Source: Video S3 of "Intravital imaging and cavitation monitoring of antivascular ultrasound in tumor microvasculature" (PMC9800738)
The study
The authors expose blood vessels in a dorsal skinfold window chamber of living, anaesthetised mice to focused ultrasound after injecting microbubbles (Definity) into the blood. They film the vessels by multiphoton microscopy at 1, 2 or 3 MPa, in tissue implanted with human FaDu-GFP tumour cells or in normal tissue without tumour. The tissue type and pressure for this movie are not given in the text available.

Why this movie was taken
It is a real-time example of one field during treatment. Red is 2 MDa TMR-dextran injected into the blood; red blood cells appear as dark voids in it. The green channel shows GFP tumour cells, if present. One panel, a single optical plane (chosen at 30-75 µm depth), about 1.1 s per frame, clock 0 to 298.9 s. Ultrasound starts about 10 s in: 5 ms pulses of about 1 MHz every 10 s for 3 min. Field about 509 µm wide; scale bar 100 µm.

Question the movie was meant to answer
What, if anything, changes in the vessels, their blood flow and the surrounding tissue during and after sonication, when, and where?

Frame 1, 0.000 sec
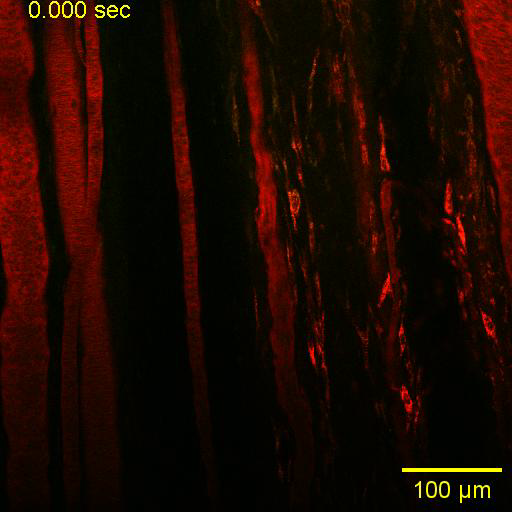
This is a living microvascular bed in the mouse skinfold, where endothelial tubes carry plasma and red cells through connective tissue. The 2 MDa dextran is too large to cross a healthy endothelium readily, so it labels plasma and would expose a breach by spilling outside. The experiment asks whether microbubbles, driven to oscillate or collapse by ultrasound, will injure that wall, alter vessel calibre or disturb flow.

Before sonication, the vessels are perfused and their barrier is largely intact: dextran fills roughly parallel vessels, from about 15 µm to more than 40 µm wide, with mostly crisp edges and dark tissue alongside. Red cells appear as rounded mottling in the wide vessel at one margin. They form fine cross-bands in its neighbour, a vessel about 30 µm wide that a thinner one of about 15 µm crosses, and in the core of the wide vessel at the opposite margin, probably because cells there move fast relative to the scan. One frame cannot give speed or direction, or firmly separate arterioles from venules.

Between the vessels on the other side, spindle-shaped cells hold bright, granular signal, some around a dark, nucleus-like centre. They are probably macrophages or other stromal cells that have taken up dextran, or are autofluorescent, so this signal predates treatment and should not be counted as ultrasound-induced leak. No clear mass of GFP tumour cells is present, which favours normal tissue without proving it.

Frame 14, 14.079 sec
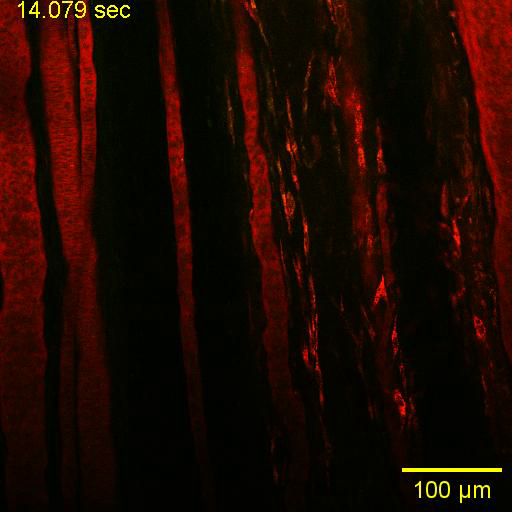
Flow begins to change within about 4 s of the nominal onset, while the endothelial barrier still holds: no dextran haze lies beside any vessel. In the wide marginal vessel next to the stromal cells, the fine cross-bands of fast red cells vanish between about 13 and 14 s and a coarse, blotchy texture takes their place. Scanning against the flow shortens red cells and scanning with it lengthens them (PMC6610068), so this flow has abruptly slowed or changed direction. In the tortuous vessel on the other side of the stromal cells, smooth lengthwise plasma streams give way to separate dark cells, again as slower flow would give.

The 30 µm vessel that the thinner one crosses still shows fast cross-bands, but its width has just slipped to about 27 µm, which may be the first step of a contraction. Inside it, a round void about 7 µm across has stayed put since before sonication while red cells stream past; it is probably an adherent leukocyte.

The whole tissue shifts sideways by about 3 µm between 12 and 14 s. Acoustic force, a muscle twitch or breathing could do this, and the slight change of focus means that brightness changes in stromal cells are not evidence of leak.

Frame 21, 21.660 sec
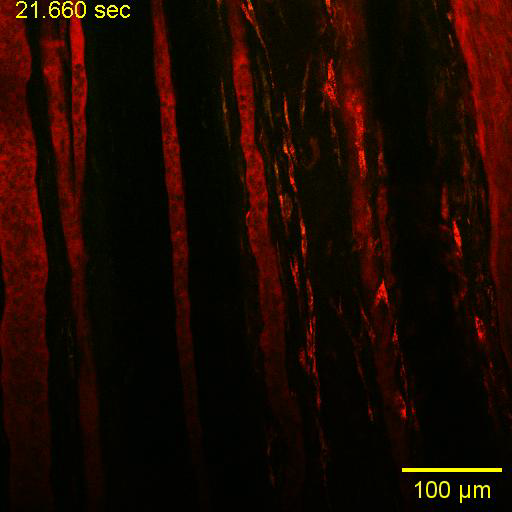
The wide arteriole is constricting, and its flow fails as it closes. Its wall is already drawn in from about 30 to 24 µm when its fast-flow bands break up into separate red cells at about 16 s, and by 21.7 s it is roughly 12-15 µm wide both above and below the point where the thin vessel crosses it. Narrowing and slowing run together, so contraction here is enough to raise resistance, although feeders outside the field may contract too. The lower part of the thin crossing vessel loses its plasma signal, through lost perfusion or a change of focus.

The straight vessels keep their calibre (about 15 and 21 µm), so tissue shift is a poor explanation. Selective narrowing over seconds suggests smooth-muscle contraction, which makes this vessel probably an arteriole. The trigger may be microbubbles straining the wall; constriction and dilation over longer, minute timescales follow microbubble sonication in chick membrane vessels (PMC10945333).

Flow fails well beyond the arteriole. In the straight vessels, red cells that were too fast to follow now creep at about 10 µm/s or less and can be tracked from frame to frame. Beside the opposite marginal vessel, a faint patch of dextran begins to show against the wall from about 17-20 s; it may be the first leak or a small change in focus.

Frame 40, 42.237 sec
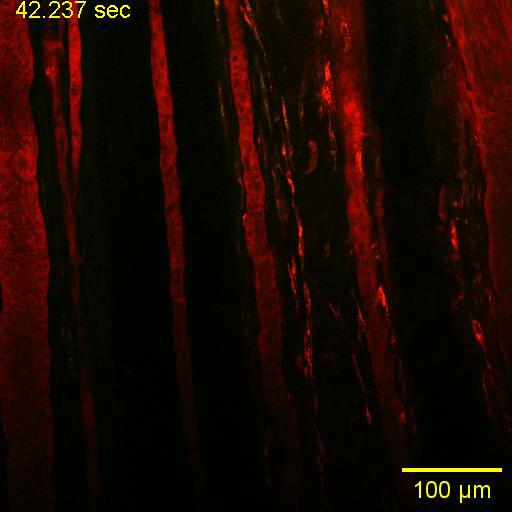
The barrier of the wide marginal vessel beside the stromal cells is probably opening at one spot. From about 26 s a dark, rounded body roughly 6 µm across sits in its wall, and dextran brightens in the tissue next to it. By 42 s this haze has spread roughly 17 µm farther out from the wall, at close to 1 µm/s, while embedded stromal structures stay visible within it. A focal wall defect fits better than defocused lumen, although tissue drift continues. The dark body could be a leukocyte, a platelet clump or a red cell caught in the gap.

The arteriole's constriction reaches its tightest: its trunk shrinks to about 8-12 µm above and below the crossing and stays tight between pulses. The thin crossing vessel narrows as well, from about 14 to 10 µm, whereas the straight vessels hold their calibre, so contraction is selective. The bright spot in the narrowed arteriole stays inside its outline and is probably trapped plasma or labelled wall material.

In the straight vessel nearest the arteriole, red cells creep at about 6 µm/s and then stop near 37-40 s, so little blood is reaching this part of the bed. The vessel among the stromal cells brightens and gains sharper margins; movement through the focal plane explains this best, although better plasma filling could contribute.

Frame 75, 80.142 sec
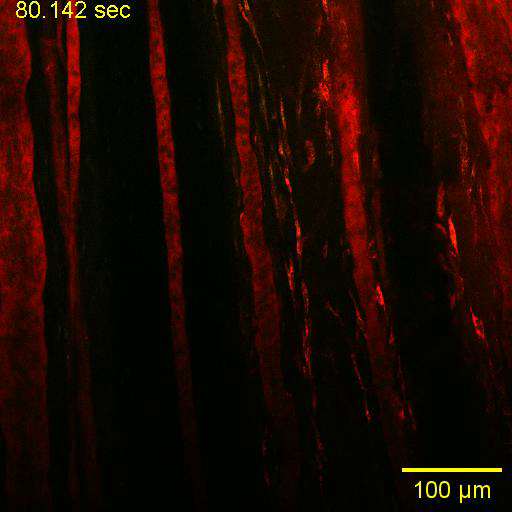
Blood flow is stalling and reversing in the middle of the bed. In the straight vessel nearest the arteriole, red cells creep forward at up to about 8 µm/s, stop near 60-64 s, run backward until about 72 s, then move forward again at roughly 15 µm/s by 80 s. Such a slosh means the pressure difference along the vessel is near zero and easily tipped, as expected when feeders constrict. Red cells in both wide marginal vessels are now coarsely clumped with bright plasma gaps. Red cells aggregate when shear falls, so these are probably venules receiving less blood.

The arteriole has started to relax. Its upper part widens from about 9 to 10-14 µm and refills with plasma, although below the crossing it is still only about 13 µm. The lower part of the thin crossing vessel also shows a plasma thread again, through refilling or a return to focus.

The leak at the clumped marginal vessel continues. Its haze brightens until about 54 s and then levels off while its edge keeps moving outward, so dextran already outside is spreading. From about 72 s dark, rounded bodies gather inside the vessel near the leaking spot, probably aggregated red cells or an early plug of platelets and leukocytes.

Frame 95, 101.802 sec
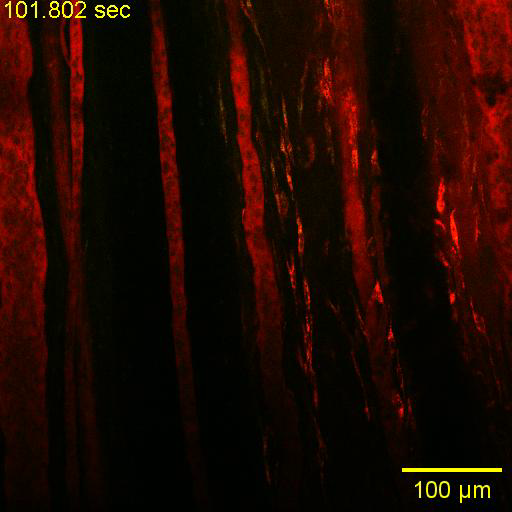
The wide marginal vessel now leaks strongly from a second stretch, some 60 µm along from the first. Between about 80 and 93 s dextran floods the stromal cells beside it: the signal there roughly doubles, and its edge jumps about 25 µm toward the dark band in under 15 s, while the haze at the first site stays level. So local and rapid a rise points to a new break in the wall rather than slow seepage everywhere or drift of the whole field. The haze stops at the dark band, probably muscle that excludes dextran. The vessel's margin dissolves into it.

At the first leak site, the dark bodies in the vessel grow into a cluster roughly 20 µm across that stays put, as a clot of red cells or of platelets and leukocytes would; dextran cannot distinguish them.

Flow returns to the straight vessels. In the one nearest the arteriole, red cells speed up from about 15 to 30 µm/s by 90 s and then become too fast to follow. This accompanies the arteriole's slow widening to about 13-14 µm, so falling resistance could explain both. In the marginal vessel beside it, clumps are drawn out lengthwise, so blood there is moving along the scan.

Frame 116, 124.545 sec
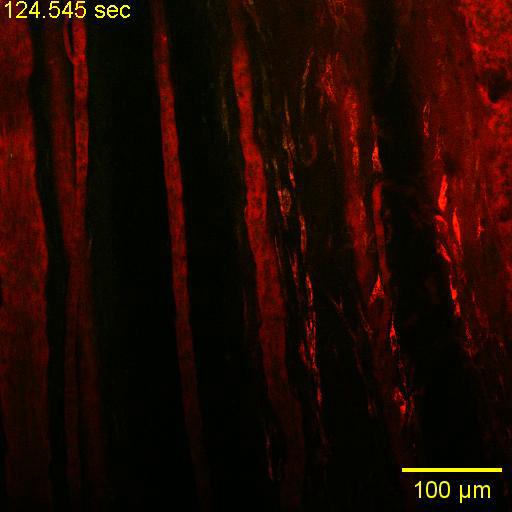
The arteriole keeps relaxing while sonication continues, and flow is recovering in part of the bed. Its trunk widens to about 16-18 µm above and below the crossing, roughly half its original calibre. Blur at its edge grows by only about 1 µm, so loss of focus cannot account for the change.

In the wide marginal vessel beside it, red cells are stretched into long lengthwise streaks around 116-119 s at unchanged calibre. Cells are lengthened when scanned along their flow and shortened when scanned against it (PMC6610068), and before sonication they were flattened crosswise here. Flow is therefore faster than in the clumped phase and has probably reversed from its starting direction.

The opposite marginal vessel stays coarsely clumped. The dark cluster in it remains in place and grows more compact, consistent with a clot or stagnant cells. Dextran beside it is still rising, clearly near the dark band, where the haze edge advances a further 5-6 µm; leakage or outward spread therefore continues, more slowly than before.

Between them, a capillary-like segment beside the dark band gradually brightens and sharpens. Refilling could explain this, but its neighbour blurs simultaneously and part of another vessel comes into view, making a slow focal shift more likely.

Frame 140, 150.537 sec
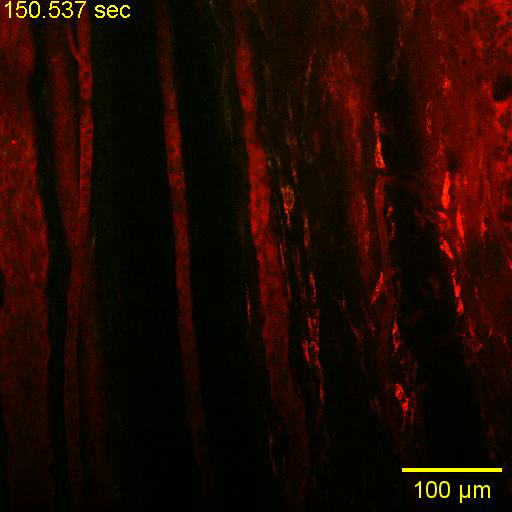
Blood in the leaking marginal vessel is grinding to a halt. Red cells below the dark cluster, still moving at roughly 10 µm/s near 134 s, creep at only 1-3 µm/s by 150 s. The cluster is now a compact oval about 20-25 µm long fixed in the vessel; a clot there could be blocking flow, although loss of plasma through the wall or poor inflow would slow it too. Dextran beside the vessel rises only slightly more, so leakage is tailing off or the tissue next to it is nearly filled.

A second, fainter haze starts to build on the far side of the dark band, around the upper end of the vessel among the stromal cells. Dextran may have passed above or below the band, or this vessel may be leaking too. Its lumen dims at the same time, so focal shift still contributes.

The arteriole relaxes further, to about 18-20 µm. In the marginal vessel beside it, red cells remain stretched lengthwise, though at times mixed with coarse mottling, so flow continues at a fluctuating speed. Red cells remain individually visible in the central vessels, whose calibres hold. The capillary-like segment dims again, supporting focal drift over refilling.

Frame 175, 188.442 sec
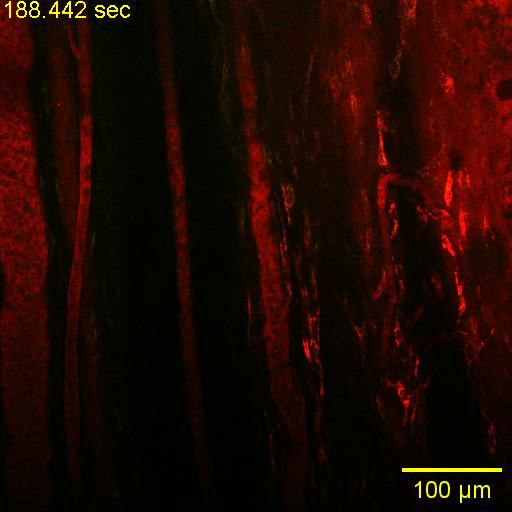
Flow stalls across much of the bed as sonication nears its nominal end (about 190 s). From about 168 to 187 s red cells in the straight vessels and in the thin crossing vessel move only a few µm/s to about 15 µm/s and change direction several times. The smoother look of the thin vessel therefore means slow, nearly standing blood rather than fast flow. In the leaking marginal vessel the cells stop altogether by about 160-170 s. In the marginal vessel beside the arteriole the lengthwise streaks give way, from about 170 s, to separate dark cells, as expected at low shear, while its calibre holds.

The arteriole no longer narrows or clearly widens, at about 17-20 µm, so its calibre does not explain this second stall; resistance elsewhere or low driving pressure probably does.

The haze beside the leaking vessel has levelled off, but the one on the far side of the dark band doubles and begins to bridge the upper part of the band. Extravasated dextran is thus still spreading, or a vessel there is leaking as well. The capillary-like segment brightens again and its bend becomes continuous; neighbouring stromal cells change outline simultaneously, so focal drift remains likelier than refilling.

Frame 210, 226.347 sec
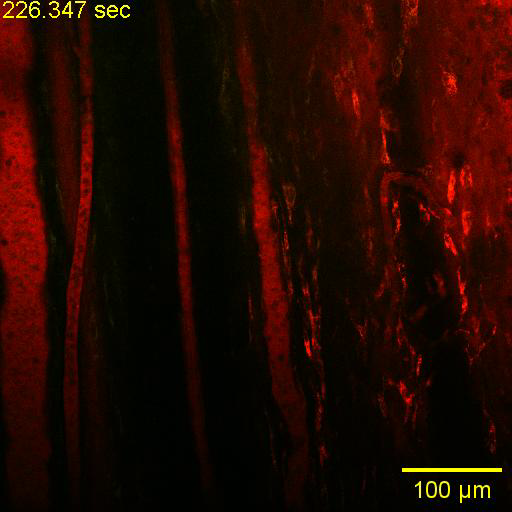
Plasma-rich blood with few red cells sweeps into the bed just after the nominal end of sonication. It appears first in the straight vessel nearest the arteriole, at about 197-200 s, then in the wide marginal vessel beside the arteriole, where mean dextran signal rises by about half between 202 and 207 s and stays high. Calibre hardly changes, so dilation is not the cause. Plasma skimmed off at slow or constricted branches could arrive as such a bolus when flow restarts; cells settling out of the optical plane is less likely because the rise is abrupt. The cells that remain are now flattened crosswise, as before sonication, so flow has probably turned back to its first direction. A few larger round voids, about 7 µm across, may be leukocytes.

In the thin crossing vessel red cells are separate and nearly single file, which fits low haematocrit. The arteriole remains partly constricted, at about 17-20 µm, more than half a minute after treatment ends.

The haze beyond the dark band strengthens by more than half and signal inside the band rises too, so dextran goes on spreading through the interstitium after the last pulse. The haze next to the leaking vessel is steady. Focal drift continues, so a fresh leak is unproven.

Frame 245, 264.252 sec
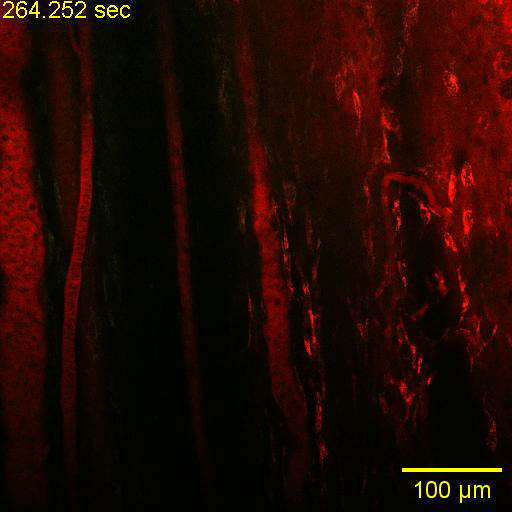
Flow returns to the thin vessel that crosses the arteriole, more than a minute after sonication nominally ended. Its large, separate red cells disappear by about 239 s, and from about 245-251 s fine cross-bands fill it and remain to 264 s. Fast red cells would be compressed into such bands by line scanning, so velocity has probably risen, although more densely packed cells would also help. The arteriole itself relaxes again, from about 18-20 to 22-23 µm; it lies somewhat out of focus, but it widens equally above and below the crossing, so smooth-muscle relaxation is probable and may have lowered resistance for this bed.

Recovery is uneven. In the wide straight vessel beside the stromal cells, blood stops or runs backward for a few seconds around 249-264 s. The wide marginal vessel by the arteriole regains a denser mottling of red cells while its plasma dims at unchanged calibre, so the cell-poor phase was transient and flow there is still slow.

The haze on both sides of the dark band has levelled off, while signal inside the band keeps rising, consistent with retained dextran spreading locally. The capillary-like bend sharpens as a central straight vessel dims, so focal drift continues.

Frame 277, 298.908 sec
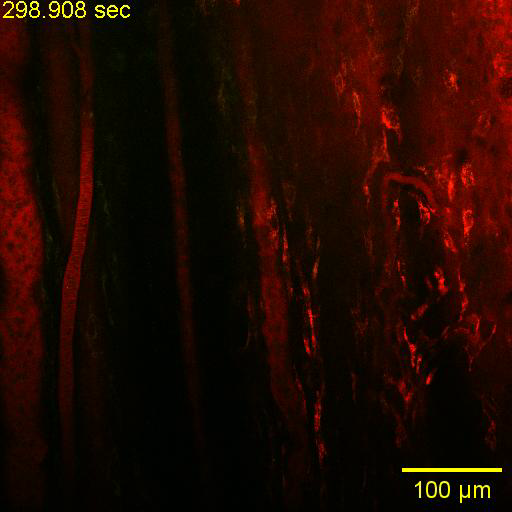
The thin vessel crossing the arteriole is carrying fast flow again almost two minutes after sonication nominally ended. Its fine cross-bands persist and become more regular by 299 s, strengthening the case that red cells are moving quickly through it; its width, about 12-14 µm, is close to its original. The arteriole has also regained most of its calibre, about 24 µm against 30 µm at the start, above and below the crossing. Its blurred image gives no reliable view of flow, but the constriction was clearly reversible.

The wide marginal vessel beside it has not recovered to match. Separate and clumped dark red cells are coarser at the end, consistent with low shear and with supply by another route.

In the widest central vessel, plasma brightens slightly near 276 s, then dims as granular stromal cells come into view over its edge. Focal drift explains that dimming better than loss of perfusion. Dextran outside the leaking vessel is not cleared, as expected for a large tracer retained in the interstitium, and it still creeps into the dark band, whose signal rises by about a quarter. No new leak is demonstrated.

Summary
The endothelium holds plasma and its 2 MDa dextran inside the vessels, while smooth muscle sets calibre and thus flow. At 0 s the vessels are sharp-edged and perfused. Within about 4 s of nominal onset, flow in the marginal vessel beside the stromal cells abruptly changes, and a 30 µm arteriole begins to close; it reaches about 8-12 µm by 42 s. Red cells in the straight central vessels slow to a creep, stop, and reverse at 66-72 s.

The marginal vessel, probably a venule, starts to leak dextran at one spot from about 20-26 s and at a second stretch from about 80 s. A dark cluster forms in it from about 72 s, and its blood stops by about 160-170 s. The arteriole relaxes from about 60 s onward, to 16-18 µm at 124 s and about 24 µm at 299 s. Flow stalls widely again at 168-187 s. Plasma-rich blood follows at 197-207 s, and by 299 s a thin vessel crossing the arteriole carries fast flow.

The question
The movie answers much of this. Selective constriction starts within about 4 s of nominal onset, is deepest at about 40-55 s, and largely reverses (0, 42, 124, 299 s). The arteriole blurs later, but it widens more than its edges blur. Flow falls early across the bed, reverses, partly recovers and stalls again. Extravasation is very probable: haze begins at the wall of one marginal vessel, surges at a second stretch (80-93 s), then appears beyond a dark band and goes on spreading after sonication (188, 226 s). It is focal at first, with no single field-wide plume. Focal drift limits exact rates. No tumour mass is seen, and cause cannot be proved without a microbubble-free control.

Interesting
1. The arteriole, and to a lesser extent the thin vessel crossing it, constricts while the straight vessels keep their calibre, and it relaxes while pulses continue. Smooth muscle may sense microbubble strain directly, or through endothelial or nerve signals, and then tire or escape; depletion of microbubbles could also weaken the stimulus. I am confident of the narrowing and recovery, not the mechanism. Calcium imaging of smooth muscle, with vasodilators or nerve block, would test it.

2. The first haze moves out at close to 1 µm/s, and strong haze finally spans more than 100 µm across both sides of the dark band. That is probably farther than diffusion alone would carry so large a molecule from one site. Convection driven by leaking plasma, or further leak sites above and below the plane, could explain it. I am confident of the spread, less of its cause. Repeated z-stacks with two dextran sizes would locate sources and separate flow from diffusion.

3. A dark body sits in the leaking wall from about 26 s, and a cluster about 20 µm across gathers there from about 72 s and stays to the end, while blood nearby slows to a stop. It could be a platelet-leukocyte plug sealing injured endothelium, or a clot of stagnant red cells. In chick membrane vessels, static dark regions thought to be clots follow microbubble activation in a few cases (PMC10945333). I am fairly sure that it persists, unsure what it is. Labelled platelets and leukocytes, with platelet depletion, would show its identity and whether it limits leak or stops flow.

